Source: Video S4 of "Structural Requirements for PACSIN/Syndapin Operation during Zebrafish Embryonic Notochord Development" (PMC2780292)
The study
The authors solve the structure of the membrane-binding domain of Drosophila Syndapin, a protein implicated in endocytosis, and use antisense morpholino (MO) knockdown in zebrafish embryos to ask what the related protein Pacsin3 does during development.

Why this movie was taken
It is one of a set of live recordings of the forming notochord in control and pacsin3 MO-injected embryos; this one is a pacsin3 MO embryo. At the one-cell stage it was injected with 7.5 ng pacsin3 MO, which targets the initiation codon, and 100 pg mRNA for mcRFP, a red fluorescent protein that labels cell membranes (shown here in grey, so cell outlines are bright). Single panel: one confocal optical section at the dorsal midline, 20x objective, through the notochord and neighbouring cells. One frame per minute for 90 min, from 90% epiboly (about 9.5 h post fertilization) to about 11 h; playback 10 frames/s. No clock, scale bar or axis labels are visible in the first and last frames; the orientation of the embryo's axes is not stated.

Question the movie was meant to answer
How do the shape, orientation and arrangement of cells in and beside the forming notochord change, if at all, over this period in a pacsin3 MO embryo?

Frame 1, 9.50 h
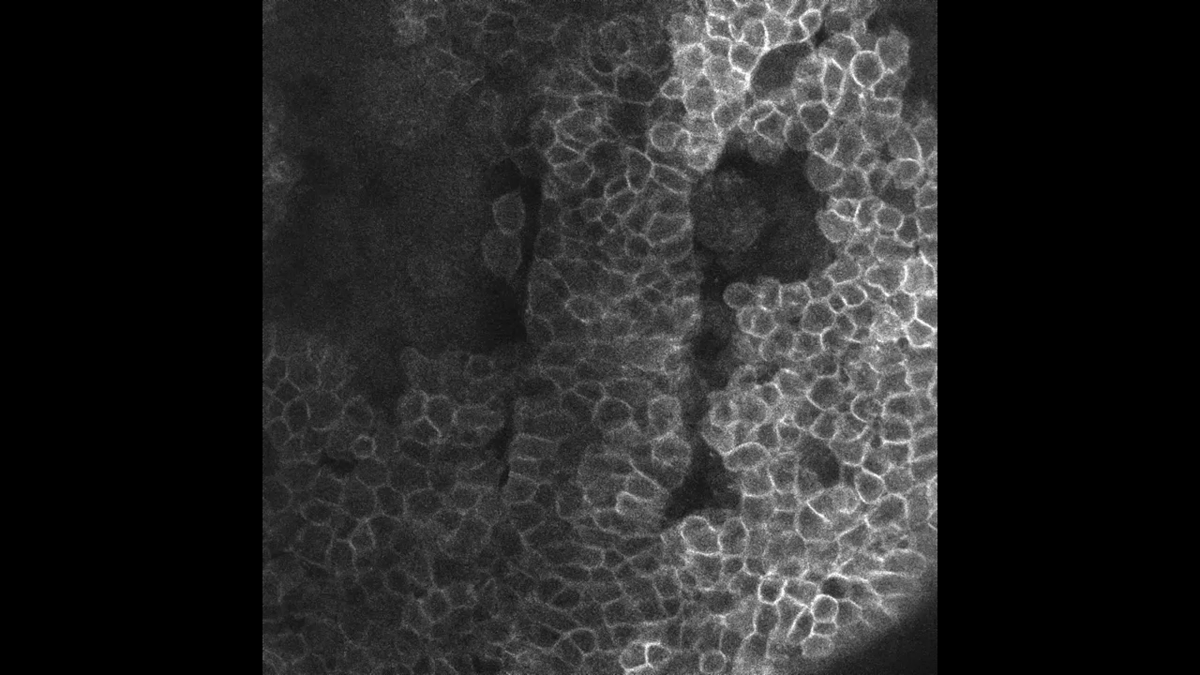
At 90% epiboly, the dorsal midline of a zebrafish embryo is assembling its notochord from chordamesoderm, flanked by mesoderm that will contribute to the somites. Normally these tissues undergo convergent extension: chordamesoderm cells lengthen across the midline, align, and wedge between one another, so the rod narrows as it lengthens [PMC5882663]. This depends on polarized protrusions, regulated adhesion and planar cell polarity signalling. Pacsin3 belongs to a family of F-BAR proteins that bind and bend membrane and link endocytosis to actin; its loss could plausibly disturb the turnover of contacts or polarity proteins. The knockdown tests whether cells can still polarize and intercalate without normal Pacsin3 levels.

Here the axis has already separated from its neighbours along part of its length: mcRFP outlines a cohesive band, several cells wide, with cell-free clefts on both flanks. Toward one end the clefts close and the boundary is hard to trace; separation may be incomplete there, or the flat section may be passing into more superficial tissue as the embryo curves away. Some axial cells are elongated across the band, but many remain polygonal and variably oriented, so ordering is partial. The flanking cells, probably paraxial mesoderm, are rounder and loosely packed around large gaps. In the companion control at the same nominal stage, most axial cells already lie across the band between straighter borders, so this disorder fits a delay or defect, although embryos differ in exact stage.

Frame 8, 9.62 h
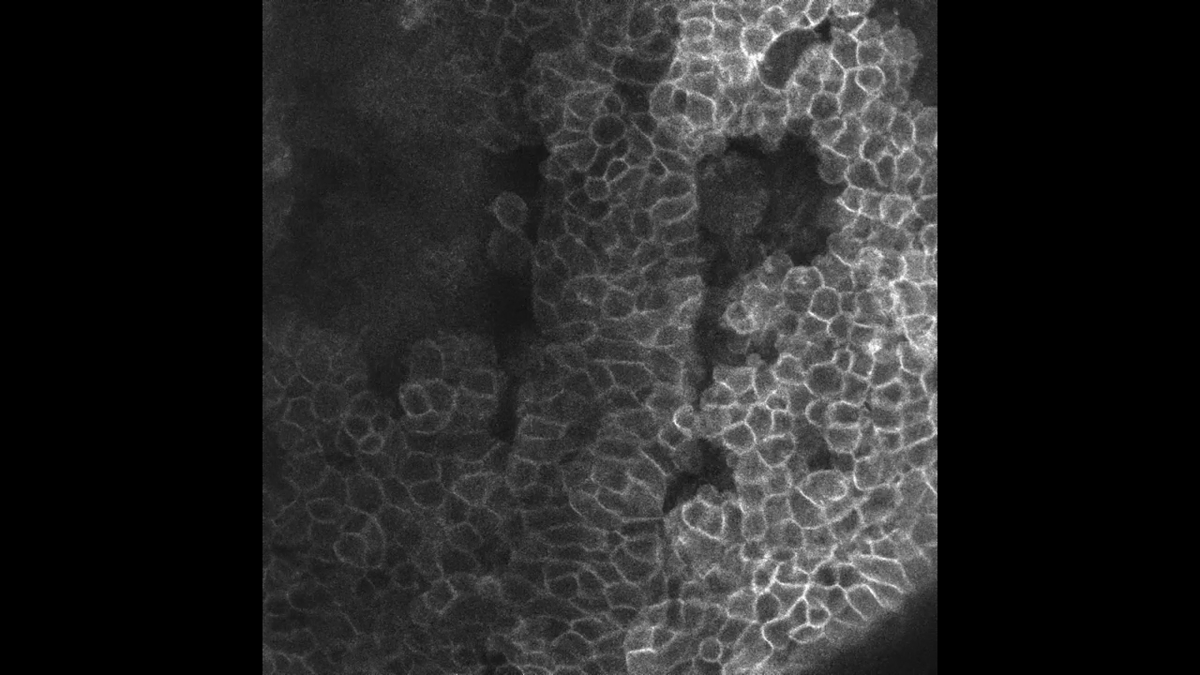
Axial and paraxial mesoderm make contact across the cleft on the brighter-labelled flank, pinching it partway along. The cleft was only about half a cell wide at this point, and the axis does much of the closing: an axial border cell bulges outward from about 9.58 h and meets the front of the paraxial cluster by 9.62 h. The paraxial cells keep most of their contacts with one another and their front edge moves little, while the neighbouring paraxial group reaches slightly farther into its gap. The outward bulge is rounded, which suggests a bleb-like protrusion; zebrafish mesendoderm cells use blebs as well as lamellipodia and filopodia in normal gastrulation [PMC2994655].

Within the axis, more cells near the end with poor separation now lie elongated across the band, and the border there is easier to trace on this flank. That fits early mediolateral alignment and boundary sharpening, though a small focus shift could also bring better-ordered cells into the section. Elsewhere the axis keeps nearly the same width and many cells remain polygonal, so sustained narrowing is not yet evident.

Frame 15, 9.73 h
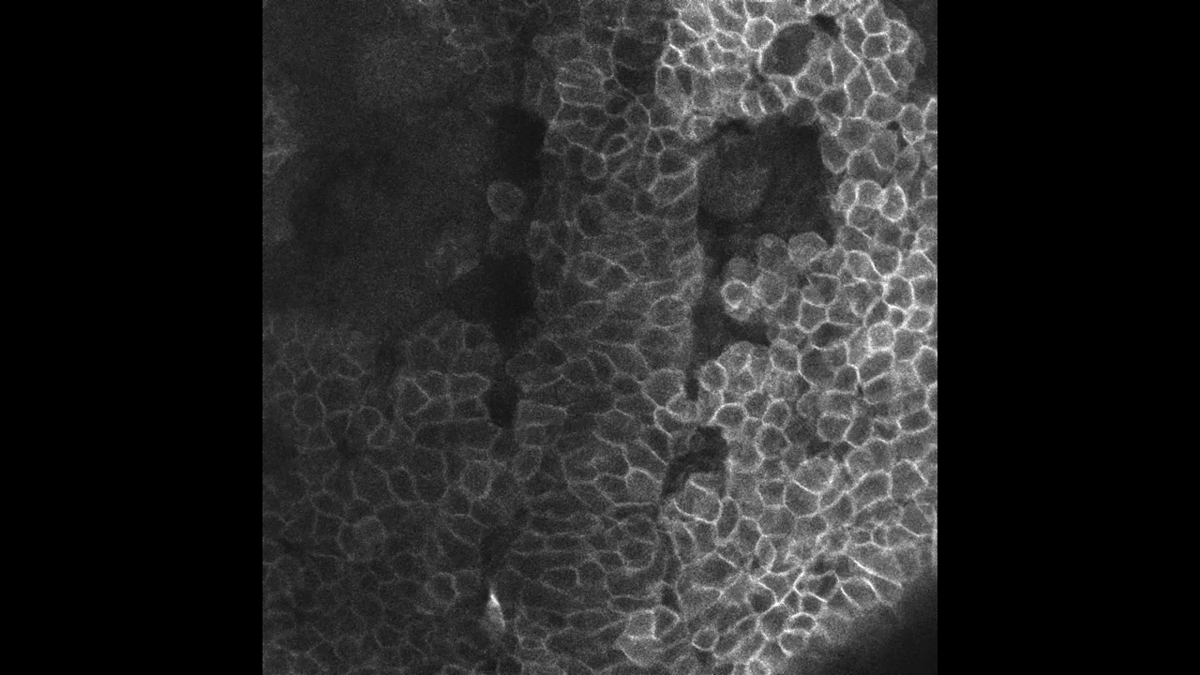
The axial boundary is becoming clearer on the dimmer-labelled flank, at the end where separation looked incomplete: a narrow cleft opens between the axis and its neighbours there. A strongly labelled cell appears along this border, first rounded and then drawn out into a spindle parallel to the axis within a few minutes. It may be squeezing or crawling along the interface, though it could also be tilting through the optical section, and its identity is unknown. Next to it, axial cells remain stretched across the band in stacked rows, so mediolateral elongation persists despite the knockdown.

On the brighter flank, the new contact between axis and paraxial cells proves weak: it parts at 9.63 h, re-forms through the bulging border cells, and thins again around 9.72 h. The neighbouring group makes little net progress and its rounded leading cells shift back and forth beside the open gap. Behind these restless edges, the paraxial sheet as a whole drifts medially by about a fifth of a cell diameter, so bulk convergence does not depend on the front cells gaining ground. Any narrowing of the axis is too small to tell over seven minutes.

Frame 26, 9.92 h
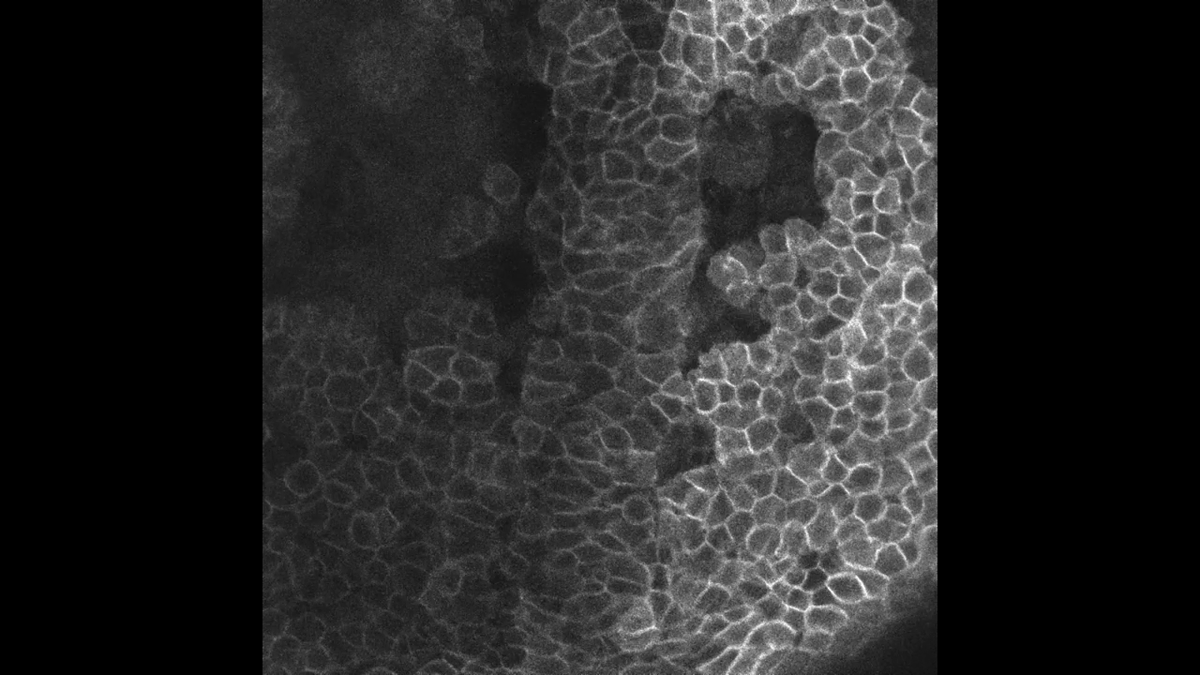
Paraxial mesoderm keeps converging, slowly, in this pacsin3 MO embryo. The protruding group that had stalled now creeps inward by less than a cell diameter over eleven minutes, with small pauses, until its front cell almost reaches the axis. The lateral wall of the large gap also shifts medially, and the dimmer flank moves inward too, so both sheets are following. The front cells stay rounded and change neighbours little, which suggests weak or short-lived traction, although normal zebrafish mesendoderm also blebs [PMC2994655].

In the axis, more cells midway along now stretch across the band, consistent with mediolateral polarization spreading, while those toward the more open end stay polygonal or lengthen along the axis. Midway, where its borders can be followed, the axis slims by roughly 5%, close to the limit of reading the edges, while tissue along it spreads apart by about 4%. The two together suggest that the elongating cells are beginning to produce convergent extension.

The bright spindle-shaped cell thinned and left the section, and the cleft beside it is again hard to trace; the boundary sharpening I described there was not stable, or shifted out of focus.

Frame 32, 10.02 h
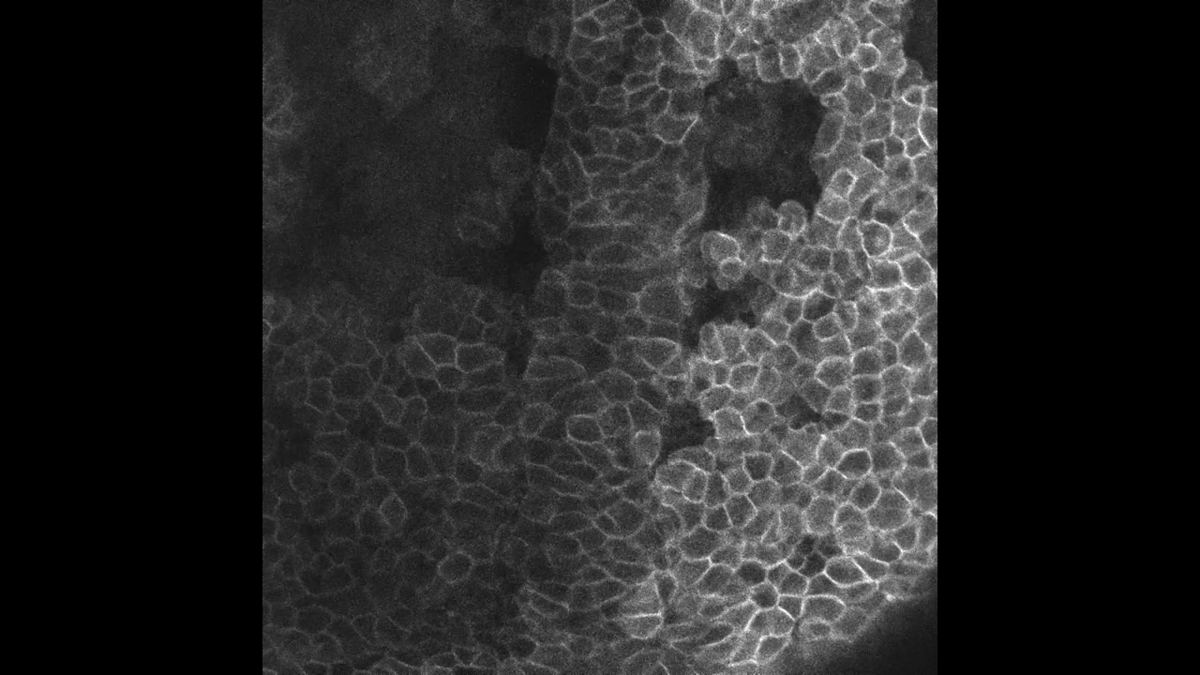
Convergent extension continues beneath an unsettled paraxial edge. On the brighter flank, the front of the protruding group changes shape from minute to minute. A small rounded bulge appears toward the axis at about 9.97 h and fades within two minutes, and the group ends with two rounded cells close to the axial border. This resembles blebbing or brief probing without firm traction, though a cell crossing the optical section could look the same. The gaps on either side stay open and the lateral wall of the larger one barely moves in itself, but the axis shifts toward it, so sheet and axis still draw together by about a quarter of a cell diameter.

The axis keeps its stacked, transversely elongated cells midway along and its polygonal cells toward the open end. Axis and both flanks shift together along the axis, which is bulk movement, but the axial tissue nearer the open end runs ahead of the tissue behind it. That stretches the axis by about 3% in six minutes, about twice as much as the flank, while its midway portion slims slightly. Rigid drift cannot make one part of a flat section outrun another, so this is probably real extension.

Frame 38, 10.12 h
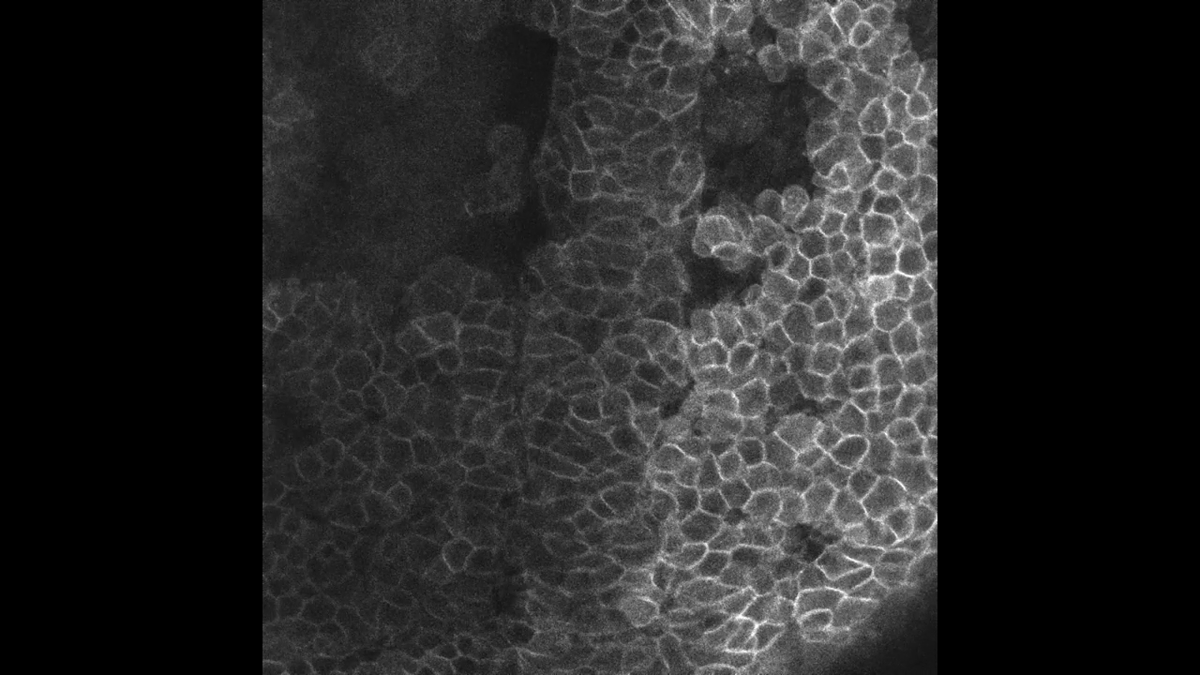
The paraxial mesoderm on the brighter flank closes most of the small gap farther along the axial border, its clearest local gain so far. The gap stays open until about 10.07 h. A rounded bulge or small cell then enters it from the paraxial edge, and by 10.12 h labelled tissue spans the space, leaving a slit against the axis. Blebbing or crawling cells probably reach across and adhere, with neighbours filling in behind, although tissue rising into the optical section could contribute. Unlike the earlier bulge that vanished within two minutes, this one is followed by contact that lasts to the end of the interval. The protruding group edges nearer the axis, but the largest gap remains.

On the dimmer flank, the cleft midway along narrows to a thin, fairly straight seam as the two tissues come together without visible mixing, so they can apparently stay separate while touching. Axial cells remain transversely elongated in many rows, and the axis goes on stretching by 3-4% in six minutes. Just beyond the closing gap it is now roughly 15% narrower than at the start, so convergent extension is proceeding.

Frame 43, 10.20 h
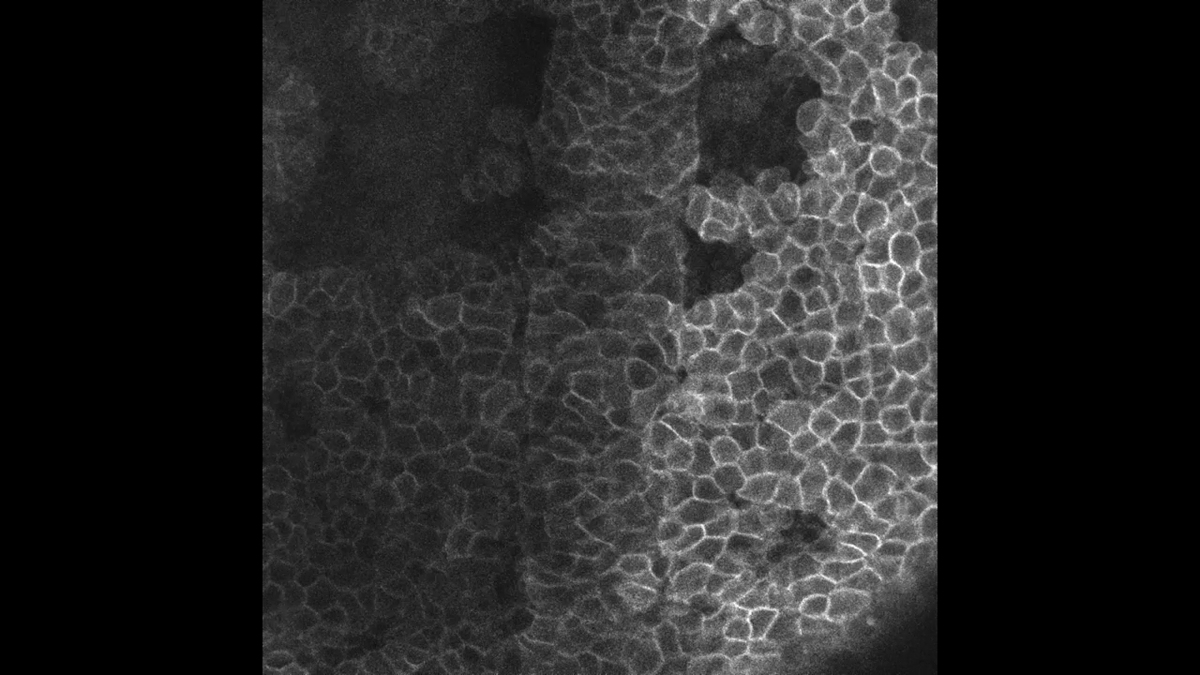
The paraxial mesoderm on the brighter flank keeps its contact with the axis through 10.20 h. Much of the remaining slit is filled from about 10.13 h by a strongly labelled cell that stretches obliquely along the border, then broadens by 10.18 h, leaving only a pinhole. It may be wedging in and spreading between the tissues, though tilting through the section could look similar. The protruding group, with its bulging, rounded cells, reaches or nearly reaches the axial edge, turning the space behind it into an almost enclosed pocket. Neither this pocket nor the largest gap closes, but the sheet lateral to them moves medially by about a quarter of a cell diameter, so steady convergence runs beneath the uneven edge.

The axial borders stay distinct despite this contact: the edge facing the gaps looks straighter, and the seam on the dimmer flank remains traceable. This fits stronger boundary tension or weaker cross-boundary adhesion, neither measured here. Transverse cell elongation now appears in some rows toward the open end, but could partly reflect focus. The axis stretches by another 3% on top of the movement it shares with its flanks, and its midway portion continues to slim.

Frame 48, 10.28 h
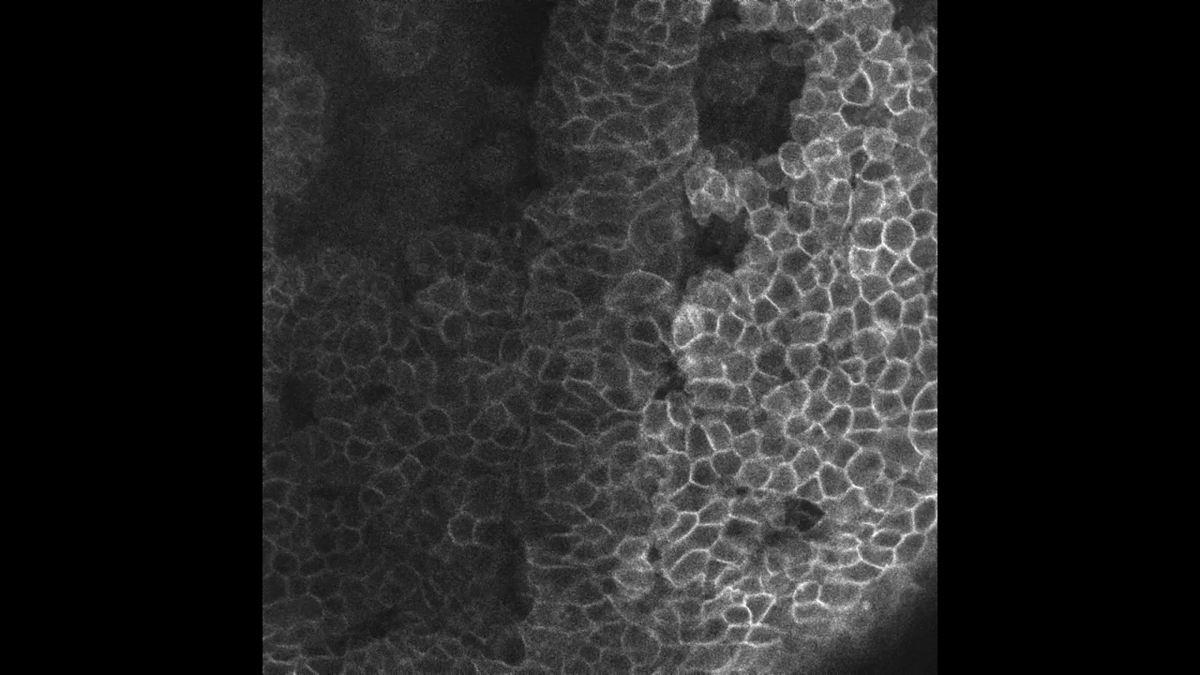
A strongly labelled cell travels along the interface between axis and paraxial mesoderm, and the contact behind it comes apart. It is drawn to a point toward the axis at about 10.22 h, then advances roughly two cell diameters toward the enclosed pocket, more than the bulk drift, and rounds up by 10.27 h. The pinhole it leaves reopens into a cleft, so the contact made there at 10.12 h has lasted less than ten minutes. This fits a migrating cell with transient adhesions, perhaps pulling neighbours apart as it goes; successive cells tilting into the section could mimic it.

Elsewhere on this flank, convergence continues: rounded cells encroach on the pocket from the side nearest this traveller, and the lateral wall of the largest gap moves medially by about half a cell. The protruding group stays at the axial edge, its front cells changing shape without spreading.

Axial cells stay transversely elongated in many rows. The axis lengthens by a further 2-3%, and just beyond the reopened cleft it is now about a fifth narrower than at the start of the movie.

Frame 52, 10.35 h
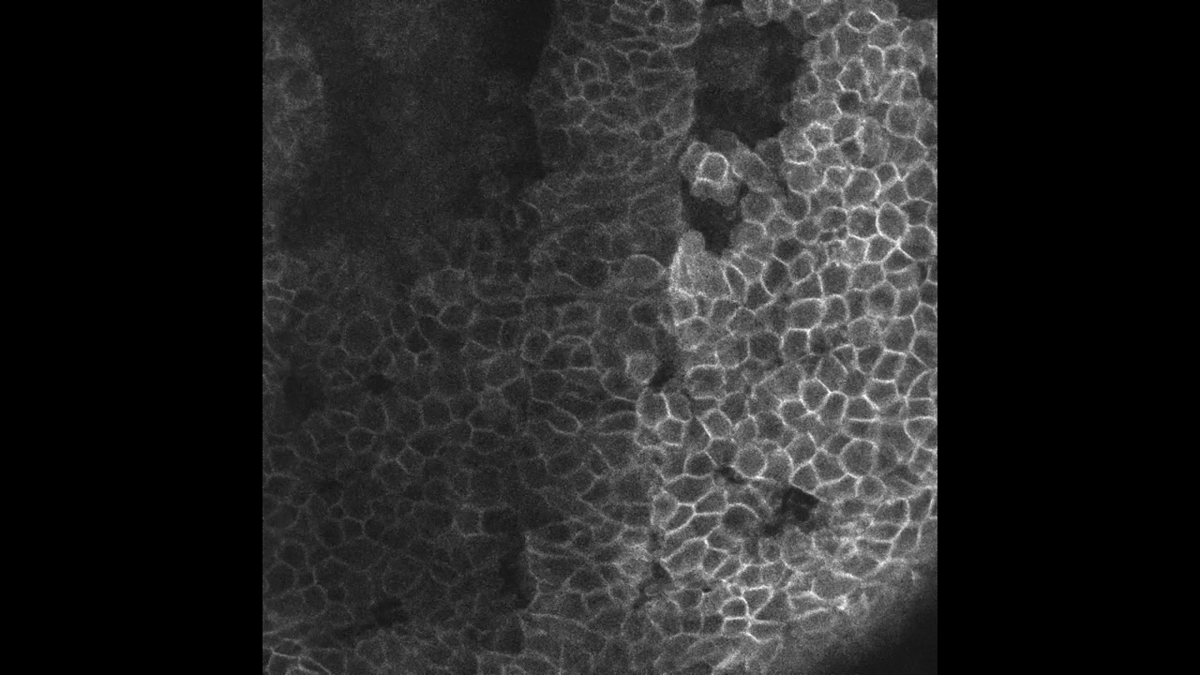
The strongly labelled border cell keeps advancing along the axial edge, now toward the enclosed pocket, which supports a migrating cell over unrelated cells tilting into the section. It is compact at 10.30 h, then lengthens parallel to the axis, and from 10.32 h a rounded tip pushes into the pocket and persists through 10.35 h, about two cell diameters beyond the bulk drift. The lasting tip suggests a pressure-driven, bleb-like protrusion with some hold behind it, though overlapping neighbours blur its outline. The cleft in its wake narrows, reopens and narrows again within minutes, so contact between the two tissues there remains unstable.

The protruding paraxial group stays beside the axis without spreading, joined to the sheet behind by a narrow neck that partly opens at 10.33 h and refills by 10.35 h, probably as cells exchange weak contacts. Farther along, a gap within the paraxial mesoderm enlarges and a slit appears beside it, so local cohesion may be loosening, unless focus shifted. The sheet nevertheless moves medially by about a fifth of a cell diameter. Axial cells remain transversely elongated in many rows, and the axis stretches and slims slightly in these four minutes.

